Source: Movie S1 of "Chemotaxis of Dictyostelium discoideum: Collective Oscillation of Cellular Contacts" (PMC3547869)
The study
Starved Dictyostelium discoideum amoebae signal to each other with self-generated pulses of extracellular cAMP. The authors had earlier reported periodic impedance changes from small groups of starved amoebae on gold electrodes, and here use optical, electrical and acoustic methods to look for their cause.

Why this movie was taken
Gold electrodes do not allow TIRF, so cells were filmed on glass, with bright field and TIRF images taken about 10 s apart. The cells (AX2 line HG1694, free cytosolic GFP) were starved for 5 h in buffer; 8,000 cells per mm², 60x oil objective. The caption calls this file TIRF (GFP glows only close to the glass), but the frames look like bright field, as captioned for the matching Movie S2; the files may be swapped. If bright field, grey levels do not report GFP. Single panel, no clock or scale bar. It represents 40 min in 121 frames (about 20 s apart, if evenly spaced); the stated 6 fps is probably playback speed.

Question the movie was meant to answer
Do the cells' appearance, shape, contact with the glass or arrangement change over time, and if so, are changes coordinated between cells?

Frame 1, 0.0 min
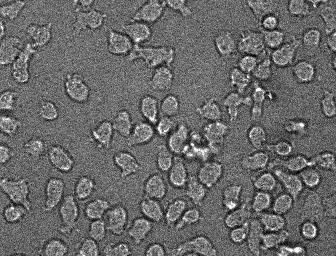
These are starved *Dictyostelium* amoebae about 5 h into development, when single cells are turning into a signalling population. In other work, cAMP binding to the receptor cAR1 activates adenylyl cyclase ACA, so each cell makes and secretes more cAMP and relays the signal to its neighbours. Receptor adaptation and phosphodiesterases then end the pulse, and the cycle repeats roughly every 5 to 10 minutes. The same receptors drive actin polymerisation and myosin II contraction. A pulse can therefore make cells briefly round up ("cringe") and then extend pseudopods toward its source. The movie asks whether such shape or adhesion changes recur, and whether neighbours make them together.

At this moment the population shows no common shape. Compact, round or oval cells lie beside flattened cells with ragged, spiky margins and a few elongated ones, so protrusion and contraction appear to be set cell by cell. Many cells are still solitary, while others touch in loose clusters; I see no clear head-to-tail streams, so aggregation is at most beginning. The highly refractile clump among the central cells could be rounded or dying cells or debris. The contrast looks like bright-field refraction, so brightness cannot be read as GFP or closeness to the glass. One frame cannot reveal synchrony.

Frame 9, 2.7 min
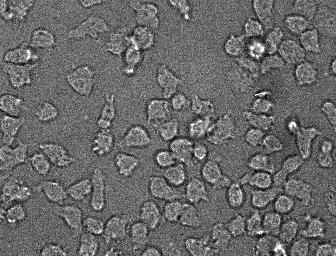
Part of the population seems to pass from contraction to spreading together, the first hint of coordination. Around the centre, several neighbours that began ragged or elongated are compact and smooth-edged by about 1.0 to 1.3 min. From 1.7 to 2.7 min many flatten again, with angular, spiky margins; one to their upper right spreads until its outline nearly vanishes. This order resembles the cAMP "cringe", in which actin and myosin II briefly round the cell before new pseudopods form. A shared pulse is therefore plausible, but cAMP is not shown, some cells stay round or change on their own, and one episode cannot establish a rhythm.

The central refractile clump now looks less like debris or dying cells: it rearranges within minutes and resolves into separate cells, one broad and thin. Similar bright bodies appear in the upper groups, probably where cells round up or climb over neighbours. Contacts remain loose, without streams.

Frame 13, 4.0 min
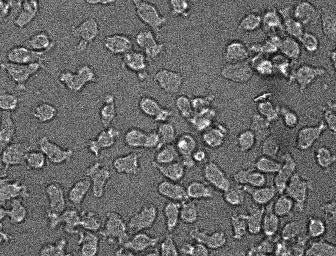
Many cells are turning from broadly spread into polarised shapes, each with a smooth, compact body and one ragged end. Several cells in and below the central group are now oval or elongated, and a few touch end to end. This fits actin protrusion becoming confined to one end while myosin II tightens the rest, as other work shows during chemotaxis. However, the long axes still point in different directions, so no shared cAMP source is evident and these contacts are not yet a stream.

Spreading and contraction of single cells are not exactly in step. Beside the central clump, a broad cell pulls in through a ragged stage and is compact by 4.0 min. The nearly invisible cell below the upper-right group regains a smooth outline only at 4.0 min, while another farther down flattens and fades. A bright, round body near the right flattens into an ordinary-looking cell, probably re-adhering. Even so, the loss of rounded shapes spans the whole field: spreading was greatest near 2.7 min in nearly every neighbourhood and is now receding in most. A shared signal therefore remains plausible, with variable responses in single cells.

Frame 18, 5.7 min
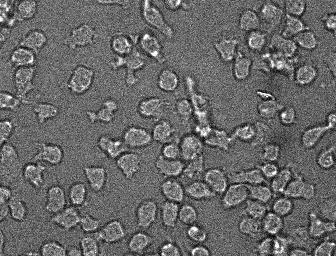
The central clump is changing from a pile of cells into a short chain. A cell at its upper edge sends out a thin process, first visible at 4.7 min and about a body length long by 5.0 min. The cell body hardly moves meanwhile, so this is more likely actin-driven protrusion than a tail left behind, and by 5.7 min the body itself is narrowing into it. At the other end, a cell elongates and joins its right-hand neighbour by a thin bridge. Cells at this stage are known to gain developmental adhesion proteins, which could hold such contacts, but this is not yet a migrating stream.

Elsewhere, two separate, thinly spread cells, one above the clump and one beside the upper-right group, contract in parallel, and more cells look smooth and compact. A weak shared contraction is possible. Yet the neighbour touching the second cell becomes angular as that cell compacts, and other cells stay ragged, so coordination remains partial at best.

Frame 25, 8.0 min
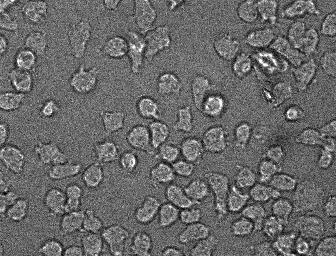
The central chain comes apart, so the contacts I suggested adhesion proteins might hold were only transient. By 6.0 min the bridge to the right-hand neighbour is gone. By 6.3 min the thin process has shortened back toward a nearly stationary body, so the cell withdrew it rather than moving into it as I had suggested. That cell then compacts, and by 7.3 min it extends again in much the same direction, spreading thinly by 8.0 min.

Several neighbours follow a similar order: ragged at 5.7 min, compact around 6.3 to 6.7 min, then angular or flat. A solitary cell left of centre ends as a flat square. This is a possible second contraction-and-spreading episode about 5 min after the first, an interval compatible with known cAMP pulsing, probably through transient myosin II contraction followed by renewed actin protrusion. However, the other central cell rounds up strongly only at 8.0 min, probably losing adhesion, and cells at upper left run out of phase. Coordination is therefore partial, and two episodes do not prove a rhythm.

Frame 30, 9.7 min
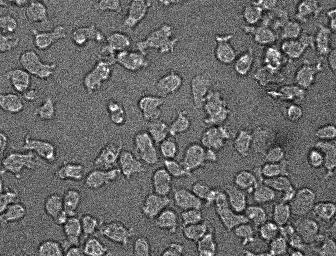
Spreading reaches nearly every neighbourhood by about 8.3 min and then gives way to polarised shapes, with a smooth body and a ragged end or narrow process, as if actin protrusion were again confined to one side while myosin II tightens the rest. At upper left, a thinly spread cell compacts by 9.0 min while a curved process reaches toward its right-hand neighbour. The strongly rounded central cell turns ragged from 8.3 min and stays spread, so its loss of adhesion, if it was that, was reversible. Several cells near it and at left also elongate, but in different directions, without streams.

Timing still differs between cells. The solitary square cell shrinks to a small two-lobed body as others extend. At upper right, one refractile cell flattens by 9.0 min and is compact again by 9.7 min, while its brighter neighbour changes outline but stays refractile, probably lying over other cells. The flattening falls within the shared spreading, but the quick return to a compact form while others stay polarised suggests that each cell's cortex sets how long its own response lasts. The population-wide spreading, about 5.5 min after that near 2.7 min, supports my second shared episode.

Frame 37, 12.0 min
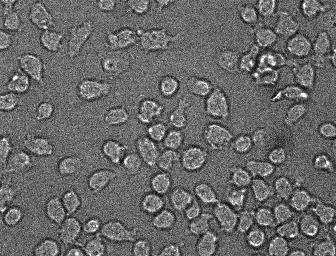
Much of the population now contracts together. Around the centre and lower right, ragged or elongated cells become smooth, compact ovals, some by 10.7 min and most by 11.3 to 12.0 min. Processes shorten and gaps open between neighbours; one central cell extends a pointed end from 10.3 to 11.3 min, then pulls it in. Withdrawal of protrusions with a smoother edge suggests that myosin II tension has overtaken actin protrusion, probably with some loss of contact with the glass, which bright field cannot measure.

The compact state returns about 5 to 6 min after the 6.3 to 6.7 min episode, itself 5 to 6 min after the first, so a shared cAMP rhythm is more plausible now, though still inferred. Rounding is gradual, taking two minutes or more, and the cells reshape less and less as it proceeds. It may therefore be recovery as the last response fades, rather than the immediate reaction to a new pulse.

Coordination remains incomplete. Cells at upper left stay thinly spread, a round cell below the upper-right group becomes ragged and then elongates, and the refractile clump there keeps rearranging. No streams form.

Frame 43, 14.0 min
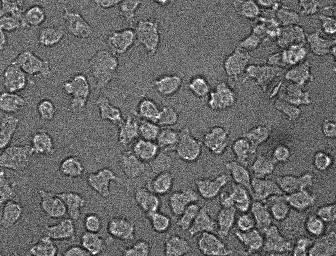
The population switches abruptly from contraction to shared spreading. Cells around the centre and lower right stay mostly smooth and compact until about 13.0 min, turn angular from 13.3 min, and many are ragged or thinly spread by 14.0 min. The upper-right group also flattens and fans out, although one cell there rounds up strongly at 13.7 min. Actin protrusion has probably overtaken myosin II tension. The switch takes only about a minute, against two to three for the rounding before it, so a cAMP pulse may arrive just before this point: in other work, cells move together during the rising phase of each cAMP wave (PMC6478855).

Similar spreading peaked near 2.7 and 8.3 min, so an interval of roughly 5 to 6 min strengthens the case for a shared rhythm, though cAMP remains unseen.

Spreading also closes gaps: a cell left of the central group moves up to join it, and several cells now touch in a loose cluster. This may be local attraction, but there is still no stream. A few small, round cells at the left and right barely respond, so coordination remains incomplete.

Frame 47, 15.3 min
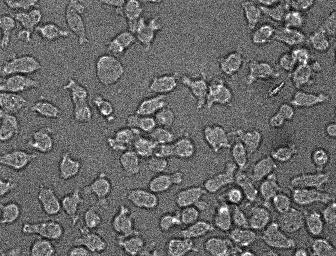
The cells move from the broad, ragged spreading phase into polarised shapes. Below the central cluster, several neighbours become smooth ovals or two-lobed cells between 14.3 and 15.3 min, with protrusions confined mainly to one end. Actin growth has probably become localised while myosin II tightens the rest of the cortex. Several of these cells put out a lobe toward the upper right while their bodies hardly move; this hints at a local shared cue, but neighbouring cells point elsewhere and no stream forms.

A large cell at the right of the cluster sends a process toward it by 14.3 min and ends two-lobed; its small knob on the opposite side is gone by 15.3 min, so competing protrusions can be short-lived. Farther up, a nearly invisible, thinly spread cell regains a smooth, broad, rounded outline, probably by thickening.

The small round cell at left, which I said barely responded, turns angular by 15.0 min and then elongates, so it may have been late; the one at far right stays round.

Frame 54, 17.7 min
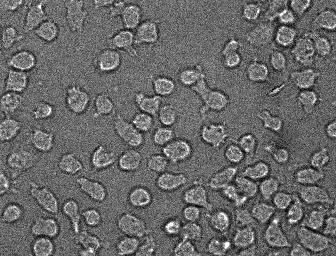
The population contracts together again, about 5 min after the 11.3 to 12.0 min episode and the fourth such contraction in a roughly regular series. Polarised and ragged cells are mostly compact between 16.7 and 17.7 min, and cells at left and upper left, many of which stayed spread last time, now largely join in. This strengthens the case for a shared rhythm, probably cAMP relay, though cAMP itself is unseen. The cells round up gradually and reshape least near the end, so myosin II tension probably prevails as the response to the last pulse fades.

The central cluster loosens into separate ovals, so its contacts were again weak enough for cortical tension, with some cell movement, to undo. The two-lobed cell at its right draws its process in by 16.7 min, whereas a cell below shifts slightly toward its lobe, so only some protrusions lead to movement.

Some cells differ: one in the upper-right group spreads until almost invisible, and a pair right of centre stays joined by a thin strand. A ragged cell right of the cluster smooths by 16.7 min but is jagged again at 17.7 min, perhaps starting the next spreading phase early.

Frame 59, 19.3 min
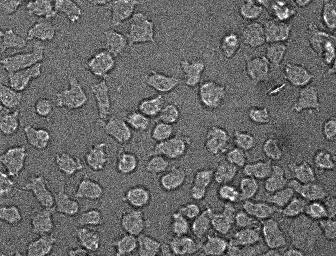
The population swings from contraction back to spreading, about 5 min after the spreading that began near 13.3 min, so the contract-and-spread cycle repeats on schedule. Most cells stay compact until about 18.3 min. Then, especially at left and upper left, ovals turn angular and by 19.0 to 19.3 min become broad, ragged or elongated, probably as actin protrusion overtakes relaxing myosin II tension. The central cluster stays mostly smooth, so neighbourhoods may respond at different times; a travelling cAMP signal could cause this, but no clear wave is visible.

The thin strand joining the pair right of centre breaks between 18.0 and 18.3 min, and both cells then reshape separately, another transient contact.

Some cells run the other way: the nearly invisible upper-right cell regains an outline, and a small cell in the lower-right group rounds up as neighbours flatten. The jagged cell right of the cluster smooths by 18.3 min before squaring off again, so it was probably fluctuating, not spreading early as I suggested.

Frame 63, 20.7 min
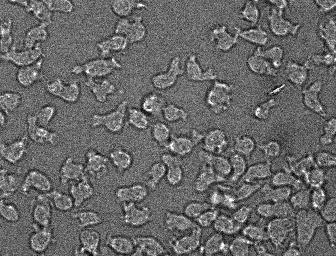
The population moves from spreading into its polarised phase, about 5 min after the one near 15.3 min. Broad cells narrow into bodies with lobes or tapered ends, probably as actin protrusion becomes confined to a few sites while myosin II tightens the sides. Two neighbours above the central cluster become bent and elongated by 20.3 to 20.7 min. A broad cell at upper left instead becomes a spindle with processes at both ends, so polarity is not always settled.

Cells at the lower edge of the central cluster respond late: one sends a thin process toward its round right-hand neighbour around 20.0 min, while others stay oval. This supports local differences in timing.

At lower right, several crowded cells elongate along roughly similar axes from 20.0 min, perhaps through crowding or a shared local cAMP gradient. At left, a small round cell elongates and touches its neighbour. Contacts are increasing locally, but axes elsewhere differ and no migrating stream is visible.

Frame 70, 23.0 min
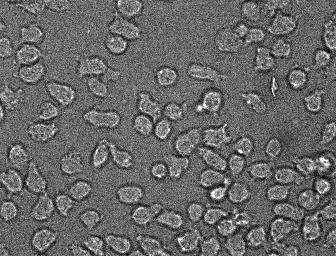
The population contracts again, the fifth such episode and about 5 to 6 min after the one at 16.7 to 17.7 min. Most polarised cells become compact between 22.0 and 23.0 min and reshape less, again probably as myosin II tension overtakes actin protrusion while the response to the last, unseen cAMP pulse fades. The upper-left spindle withdraws both processes; of the two bent cells above the central cluster, one rounds up and the other straightens.

At lower right, the aligned, crowded cells shorten into smooth ovals with clear gaps between them. The alignment I noted was therefore not the start of a stream, and increased contact there was transient. A refractile body among them resolves into a small rounded cell, probably one that had overlapped its neighbours.

Exceptions persist. A cell in the upper-right group spreads until almost invisible at 22.0 min, while two cells left of centre join at their tips and stay joined. A cell right of the central cluster turns jagged at 23.0 min, perhaps only its own fluctuation.

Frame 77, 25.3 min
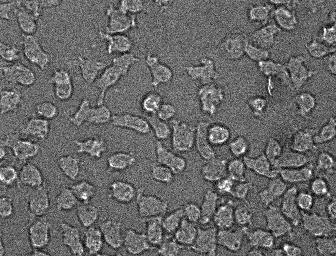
The population swings from contraction to spreading again, about 5 to 6 min after the last such switch, extending the rhythm to another cycle. Most cells stay compact until 24.0 min; by 24.7 min many are angular or thin, and by 25.3 min raggedness and elongation reach nearly all neighbourhoods. Such a quick, widespread switch supports a shared signal, probably cAMP, letting actin protrusion overtake myosin II tension.

Spreading again brings cells together. Above left of centre, a cell stretches into a long body whose tail nears the cell below, and a round cell of the central cluster elongates toward its left-hand neighbour, forming a loose chain. At lower right, two flattened cells lie side by side. Earlier contacts dissolved at the next contraction, so this is not yet a stream. The tip-joined pair left of centre had separated by 24.0 min, before the spreading began.

The jagged cell right of the centre was only fluctuating: it smooths by 23.7 min and stays compact while neighbours spread. Another central cell rounds up strongly from 24.7 min.

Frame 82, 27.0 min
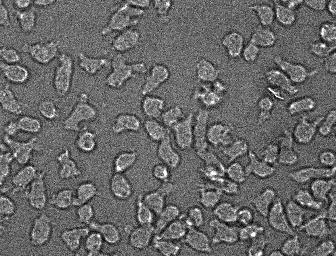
The population moves from spreading into its polarised phase, 5 to 6 min after the last one, so the sequence continues. Many ragged cells narrow into tapered, bent or triangular bodies between 25.7 and 27.0 min, probably as actin growth concentrates at a few sites while myosin II tightens the rest.

Contacts now dissolve even before a general contraction. Above left of centre, the long cell withdraws its tail by 25.7 min, and the loose chain beside the central cluster opens as its left-hand members shorten. Others form: an oval left of centre lengthens to touch the cell below, and a strap-like central cell stretches end to end with its lower neighbour. This resembles local streaming, but no collective movement follows.

The strongly rounded central cell spreads again, another reversible loss of adhesion, if it was that. The compact cell right of centre protrudes only from 26.0 min, so it was late, not unresponsive. Meanwhile a ragged cell at left and a small one below the cluster round up out of phase.

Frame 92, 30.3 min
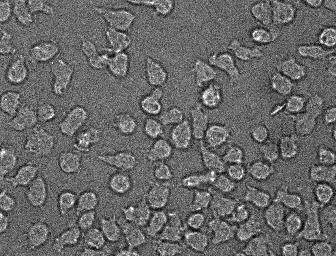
The population contracts again, the sixth such episode, about 5 to 6 min after the last. Around the centre, bent and elongated cells become smooth ovals from 27.7 min, and most are compact by 28.7 to 29.3 min, when reshaping is least, probably as myosin II tension prevails and the last response fades. By 30.3 min several cells at left, upper left and lower right are angular or thin, so spreading is restarting. This timing fits a shared, unseen cAMP rhythm.

Contraction again breaks contacts: the pair left of centre separates by 27.7 min; the lower cell stays round while the upper later tapers. Above them, three cells touch by 30.3 min, without streaming.

Some cells keep their own time. A round cell at left spreads, rounds up at 28.7 min and spreads again, too fast for the shared cycle and probably cortical. Right of centre, a thin strap-like cell shortens from 28.7 min and is round by about 29.7 to 30.0 min, late, and stays round as others begin to spread. In the lower refractile pile, a cell stretches into a thin strand at 29.7 min, then shortens, perhaps while freeing itself from overlapping neighbours.

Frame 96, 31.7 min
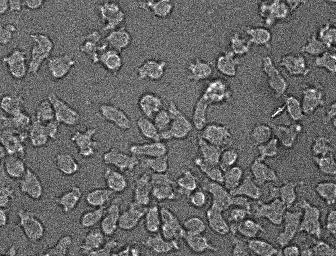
The population passes through spreading and begins to polarise, 5 to 6 min after the same switch near 25 to 26 min, so the shared rhythm continues. Around 30.7 to 31.0 min many cells are angular or thin; by 31.7 min several are tapered or rod-like, probably as actin growth narrows to a few sites and myosin II tightens the sides. A central oval pushes out a ragged left lobe, then becomes a smooth wedge by 31.3 min, and a thinly spread cell right of centre narrows into a spindle. Others keep knobbly or spiky margins, so the switch is incomplete.

Contacts increase. Four central cells close around one another by 31.3 min, and a strap-like cell bends up to touch the refractile cell above it. Cells from there toward upper right form a loose, gapped line, perhaps local attraction, but without collective movement.

The lower refractile strand shortens and the pile resolves into an angular and a small round cell, supporting overlap.

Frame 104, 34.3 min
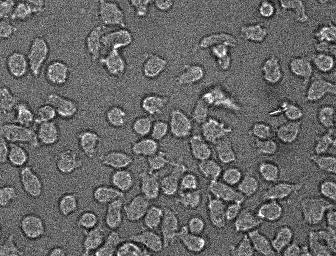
The population contracts together again, the seventh such episode and about 5 min after the last, so the rhythm holds. Tapered and spiky cells lose their processes from about 32.7 min, and most are smooth ovals with clear gaps by 34.0 to 34.3 min. Rounding is again gradual while reshaping dies down, probably as myosin II tension overtakes actin protrusion and the response to the last, unseen cAMP pulse fades.

Contraction undoes the latest contacts. In the central foursome, one cell curves around its small neighbour at 32.7 min, then shortens as all four separate by 34.0 min. The loose line toward upper right also breaks up: its cells shift and regroup, one lying curved over a refractile neighbour, so it was no stream.

Exceptions remain. The refractile central cell stretches a long process away from its strap-like neighbour while others shorten, and three upper-left cells stay in contact as one bends. A strongly rounded body at left flattens again by 34.3 min. One central cell rounds up at 33.3 min but is ragged by 34.3 min, either spreading early or fluctuating on its own.

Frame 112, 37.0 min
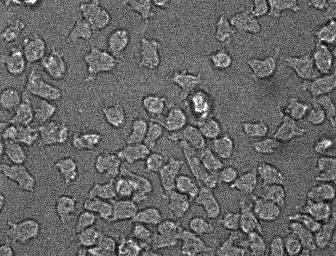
The population completes its seventh contraction and then spreads again. Most cells tighten further into smooth, rounded bodies until about 35.7 min. From 36.0 min they turn angular, and by 36.7 to 37.0 min ragged margins and processes appear in nearly every neighbourhood. Spreading comes about 6 min after the last switch, so the rhythm holds, probably as actin protrusion overtakes myosin II tension after a shared, unseen cAMP pulse.

The refractile central cell, which I listed as an exception, was partly just late: it withdraws its long process by 35.3 min, but then stays strongly rounded while others spread. The ragged central cell below it smooths by 35.7 min, so it was fluctuating, not spreading early.

Spreading again packs the central cells together, and one stretches into a long strap between neighbours. Yet the upper-left trio separates, and the small refractile cell towards upper right frees itself from its curved neighbour. Contacts are still being exchanged, without a stream.

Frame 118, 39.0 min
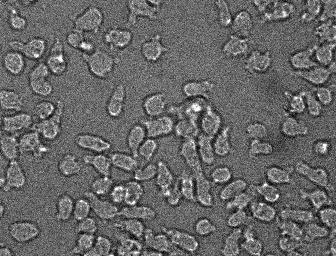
The population passes from ragged spreading into its polarised phase, about 6 min after the last such switch and so roughly in step with the shared rhythm. Margins stay spiky until about 38.0 min; by 38.3 to 39.0 min many cells are smooth rods, wedges or ovals, probably as actin growth narrows to a few sites and myosin II tightens the rest. A solitary cell left of centre shows the sequence: it stretches out a broad process from 37.7 min, is tadpole-shaped at 38.0 min, then becomes a smooth rod.

The refractile central cell, rounded while others spread, turns irregular and sends a thin process to one side from 37.3 to 37.7 min, so it was late again. Its middle stays thick and refractile as neighbours close around it, so it does not fully flatten. In the lower centre, a cell arched beside a refractile neighbour shortens until both lie compactly side by side.

The long central strap becomes two bodies joined by a narrow neck, so what I called one stretched cell may have been two placed end to end. Central cells line up locally, but no stream moves.

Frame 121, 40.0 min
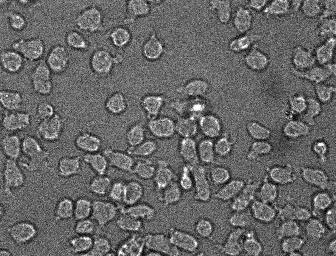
The population starts to contract together again, the eighth such episode and about 5 to 6 min after the last. Rods, wedges and spiky cells shorten into smooth ovals from 39.3 min: the rod left of centre is nearly round by 39.7 to 40.0 min, and a spiky cell above the centre keeps only one point. Myosin II tension is probably overtaking actin protrusion again as the response to the last, unseen cAMP pulse fades.

The central strap parts at its neck by 39.7 min, supporting two cells placed end to end. The refractile central cell does not round up with the others: it keeps a small thick centre with a thin extension to one side. Others still protrude: a cell at left fans out thinly and the small far-right cell extends a short process.

Over 40 min, then, shape cycles recur every 5 to 6 min across many cells, with local delays and independent fluctuations. Contacts form and dissolve without streaming. Bright field alone cannot show whether adhesion to the glass cycles too.

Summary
Starved *Dictyostelium* amoebae are known to relay cAMP pulses that also drive their actin and myosin II cortex. Here, many cells repeatedly pass through three states: smooth and compact, then broad and ragged, then polarised with one or more tapered ends. Probably actin protrusion surges first, then narrows to a few sites, and finally myosin II tension rounds the cell.

Spreading is the sharpest step, taking about a minute. It peaks near 2.7, 8.3, 14.0, 19.7, 25.0, 31.0 and 37.0 min, an average period of about 5.7 min. Cells are most irregular about a minute later, then round up gradually over two to three minutes. They are roundest near 0.7–1, 6.7, 12.7, 17.3–18.7, 23.7, 29.0 and 35.3 min, and change shape least around then. The period fits known cAMP pulsing (about 5–10 min, PMC4938087). Cells in other work move together while cAMP rises (PMC6478855), so each pulse probably comes close to the start of spreading, and rounding is probably recovery. cAMP was not imaged.

Individual cells often ran late or fluctuated on their own. Neighbours touched, lined up and separated again, and no migrating stream formed in 40 min.

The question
The movie answers it largely. Cell shape and appearance change rhythmically, and every large neighbourhood of the field spreads within about 40 s of the others, although single cells depart from the rhythm in every cycle. The best evidence is the passage from compact cells at 12.0 min to ragged ones at 14.0 min, and the same switch from 24.0 to 25.3 min and from 35.7 to 37.0 min. Arrangement also changes: contacts form and dissolve, without lasting aggregation.

Bright field alone cannot measure contact with the glass. The file captioned as S2 is the TIRF view of this same field, so the captions are swapped. There, the GFP-bright area near the glass grows by roughly a third at each shared spreading, so contact cycles with shape. The cause remains inferred.

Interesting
1. Some cells reshape faster than the shared rhythm. A left-hand cell is round at 27.3 min, ragged by 28.0 min and round again at 28.7 min, and a cell right of the central cluster switches between smooth and jagged from 16.7 to 18.3 min. A cortical oscillator independent of cAMP could explain this; confidence is moderate. Test: track shape in cells lacking ACA or cAR1, with an actin reporter.

2. Contacts form largely during spreading and often break during contraction (12.0, 23.0, 34.3 min). Cortical tension may overcome adhesion that is still weak, delaying streaming. The pattern was judged by eye and the cause is uncertain, because some contacts broke earlier. Test: compare contact lifetimes in myosin II mutants, adhesion mutants and older cells.

3. Neighbourhoods are slightly out of step: in the paired TIRF movie, cells near the upper edge make contact about 20 s before those around and below the centre. A passing cAMP wave or different sensitivity could cause this; confidence is low, because the delay is about one frame and the bright-field trend is weaker. Test: map shape phase against a cAMP FRET sensor at a faster frame rate, then deliver uniform cAMP pulses, which should remove only delays due to travel.

